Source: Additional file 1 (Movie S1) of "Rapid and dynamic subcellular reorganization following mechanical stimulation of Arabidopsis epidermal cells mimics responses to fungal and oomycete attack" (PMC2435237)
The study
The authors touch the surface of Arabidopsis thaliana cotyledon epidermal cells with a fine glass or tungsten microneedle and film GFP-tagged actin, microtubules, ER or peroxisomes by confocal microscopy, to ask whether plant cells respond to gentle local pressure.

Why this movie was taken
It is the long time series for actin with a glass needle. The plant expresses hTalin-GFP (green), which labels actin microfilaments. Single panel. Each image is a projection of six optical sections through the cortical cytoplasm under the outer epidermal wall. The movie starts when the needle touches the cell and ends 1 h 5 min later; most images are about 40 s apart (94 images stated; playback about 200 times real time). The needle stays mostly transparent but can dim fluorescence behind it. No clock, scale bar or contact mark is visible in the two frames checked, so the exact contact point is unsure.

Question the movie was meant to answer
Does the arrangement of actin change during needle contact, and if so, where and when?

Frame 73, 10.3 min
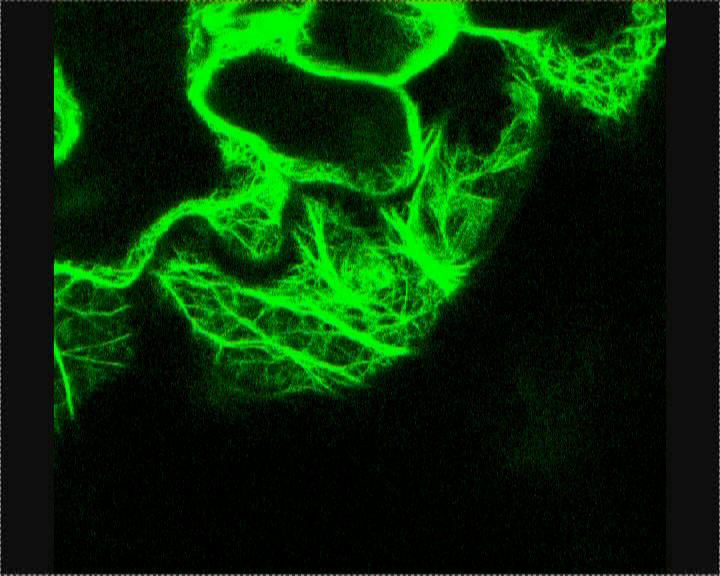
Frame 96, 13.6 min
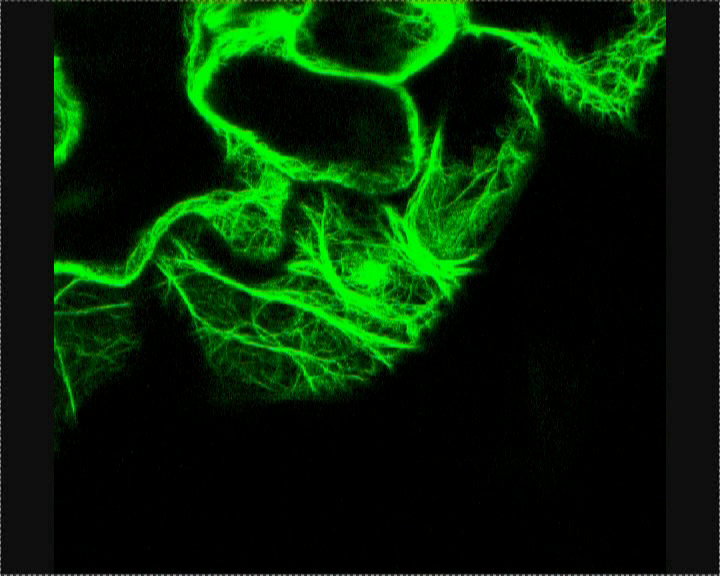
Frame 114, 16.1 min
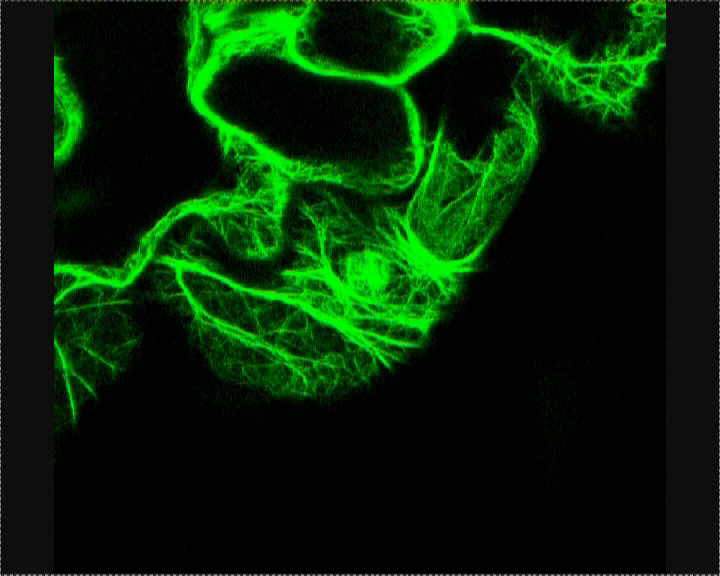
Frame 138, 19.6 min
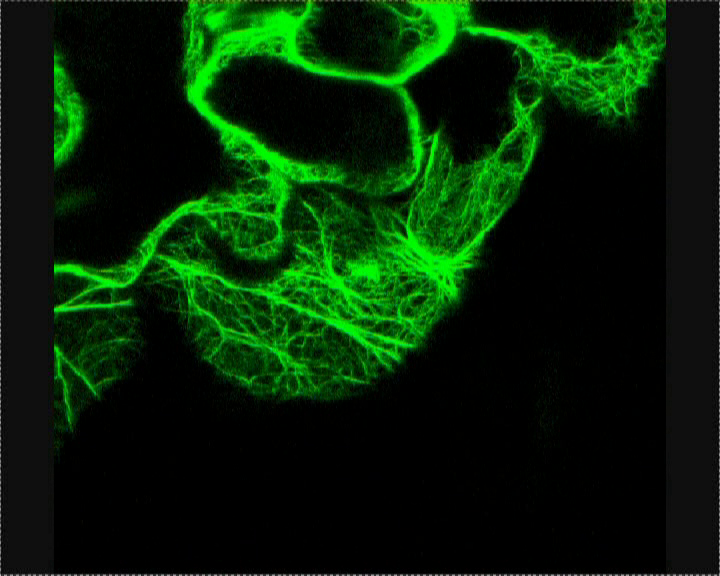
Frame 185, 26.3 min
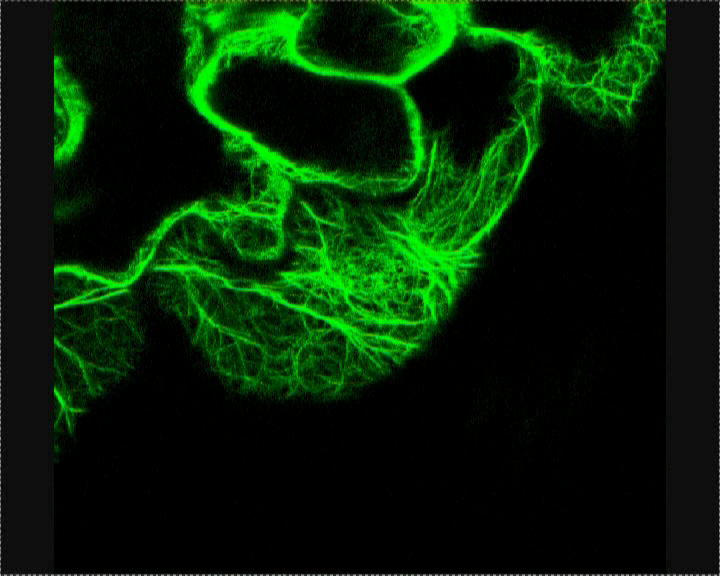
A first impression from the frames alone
The star-like junction seems to move inward from the cell margin, so it may not be fixed to one wall point. Frames: the focus first lies at the outer end of the heavy oblique bundle, close to the cell margin (9-13 min). By 47-50 min its centre lies farther from the margin and nearer the corner of the rounded neighbour, trailing straight spokes back to the margin, while that corner moves much less. Over the same time the patch beside it stays almost in place. The notes treat the junction as a lasting anchor; a moving one suggests a cortical node under a balance of pulling bundles, sliding or being reassembled in steps. Inference: myosin pulling, or preferential bundling on its inner side, could move it. The displacement is judged by eye from the contact sheets.

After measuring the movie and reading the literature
An actin star drifts inward beside the touch
In the one touched plant cell filmed here, a star-shaped meeting point of actin cables shifted gradually about 5 to 8 micrometres away from the cell edge while the cell walls stayed almost still, but ordinary actin remodelling in the same movie often gives shifts as large.

What could not be tested comes first: no untouched actin movie exists, no z-stacks are supplied, and neither myosin nor tension was perturbed. A test that went against the finding is also decisive for its weight: on 400 random axes over bright actin in the same movie, 35% show a shift as large as the star's and 10% do so almost monotonically. The count is one star in one cell, with 0 of 2 other actin movies repeating it.

Within that limit, the first reader was right. The star lies beside the patch under the needle and grows from a heavy oblique bundle already present in the first image. Along that bundle, the brightest point lies at 87 px at 16-20 min, 73 px at 24-28 min, 65 px at 42-50 min and 61 px at the end, while the visible margin stays near 127 px. A free two-dimensional peak moves from (267,435) to (245,419), and the ridge at fixed x rises 23 px. The centroid gives only 16 px and moved outward before 20 min. I therefore state 5-8 µm, using a scale estimated from the Fig. 2 bar. Neighbouring walls shift by at most 7 px. Early saturation and the brightness drop near 13 min do not explain a shift that comes later, and raising gain on late images does not recreate the early position. The patch also moved about 10 px toward the star, so their approach is shared.

The course is gradual; a single step fits worst and consecutive images show no second star taking over. Pattern matching supports only 8-11 px of displacement to 50 min and fails later. The rest fits fading of the outer end while the inner end keeps its actin. I infer a bundle remodelled along its length over a node dragged by motors. Tilt or focus change remains possible because the visible areas of two neighbours change.

Figure 2E-J already shows the shift, but in what I read the authors do not mention it. They state that cables near the contact are dismantled and reoriented, which covers the likely process. The nearest mobile plant actin star I opened surrounds the migrating sperm nucleus, where inward actin movement is reduced by myosin inhibitors; that does not test myosin here. The result is a real, modest, single-cell movement with an open cause.

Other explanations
1) A node dragged as one body by unequal pulling, for example by myosin XI. For: 8-11 px pattern shift, gradual course. Against: pattern shift is under half of the peak shift; no tension, ablation or mutant data, so untested. Likelihood 0.12.

2) Focus drift, tilt or indentation makes a sloping bundle seem to slide in the projection. For: left cell's visible area grows 8526→10119 px and top-right's falls 12981→11088; no z-stacks, so it cannot be excluded. Against: central-cell area (39436→38427) and margin hold; walls move at most 7 px and mostly the other way. Likelihood 0.15.

3) Saturation, gain change or needle dimming. For: saturation and background drop near 12.6-13.5 min; the paper says the needle dims Fig. 2F-J, and local dimming was not measured. Against: the 87→61 px shift comes after the drop; gain 2-4 on late images gives peaks 54-66, not 87. Likelihood 0.05.

4) One star fades and a separate one forms. For: outer end fades. Against: intermediates in consecutive images; a single step fits worst. Likelihood 0.03.

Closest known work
Nearest: PMC2435237 (opened in part), the source paper: same cell; dismantling, reorientation and focusing of cables near the contact are stated. New: only the measured retreat of one off-contact star from the margin.

PMC4221737 (opened, passages): Arabidopsis central cell; F-actin moves inward from the periphery, reduced by BDM, NEM and dominant-negative ROP8, and an aster-like array travels with the sperm nucleus. Same: inward movement and a mobile star-like array in a plant cell. Differs: gamete cell, nucleus-bound, no touch.

PMC2504477 (opened, one keyword passage): GFP-labelled MYA2 myosin head labels inner microfilaments; no moving star in that passage.

PMC13280191 (not opened, abstract opening only): cortical actin can remodel within minutes after mechanical signals.

PMC5316839 (not opened, abstract only): vortex-star-aster transitions in HeLa cells.

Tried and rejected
A line-voting detector recovered synthetic asters within 2 px but jumped between crossings on real images, so it was not used. Summed frame-to-frame displacement: hub (-10,-7), but integer-rounded; an imposed drift of 13.3 px came back as 15 and 14. The centroid before 13 min is flattened by saturation and the early shift is not claimed. Matching after 50 min is ambiguous. The brightest spot in S3 alternates between structures, so no path was claimed. One other heavy bundle keeps its outer half-maximum at 82-88 px, but the 400-axis test shows large shifts are common elsewhere, so the claim that the retreat is special to this star was dropped. Approach to the patch as a property of the star alone was dropped because the patch moves too.

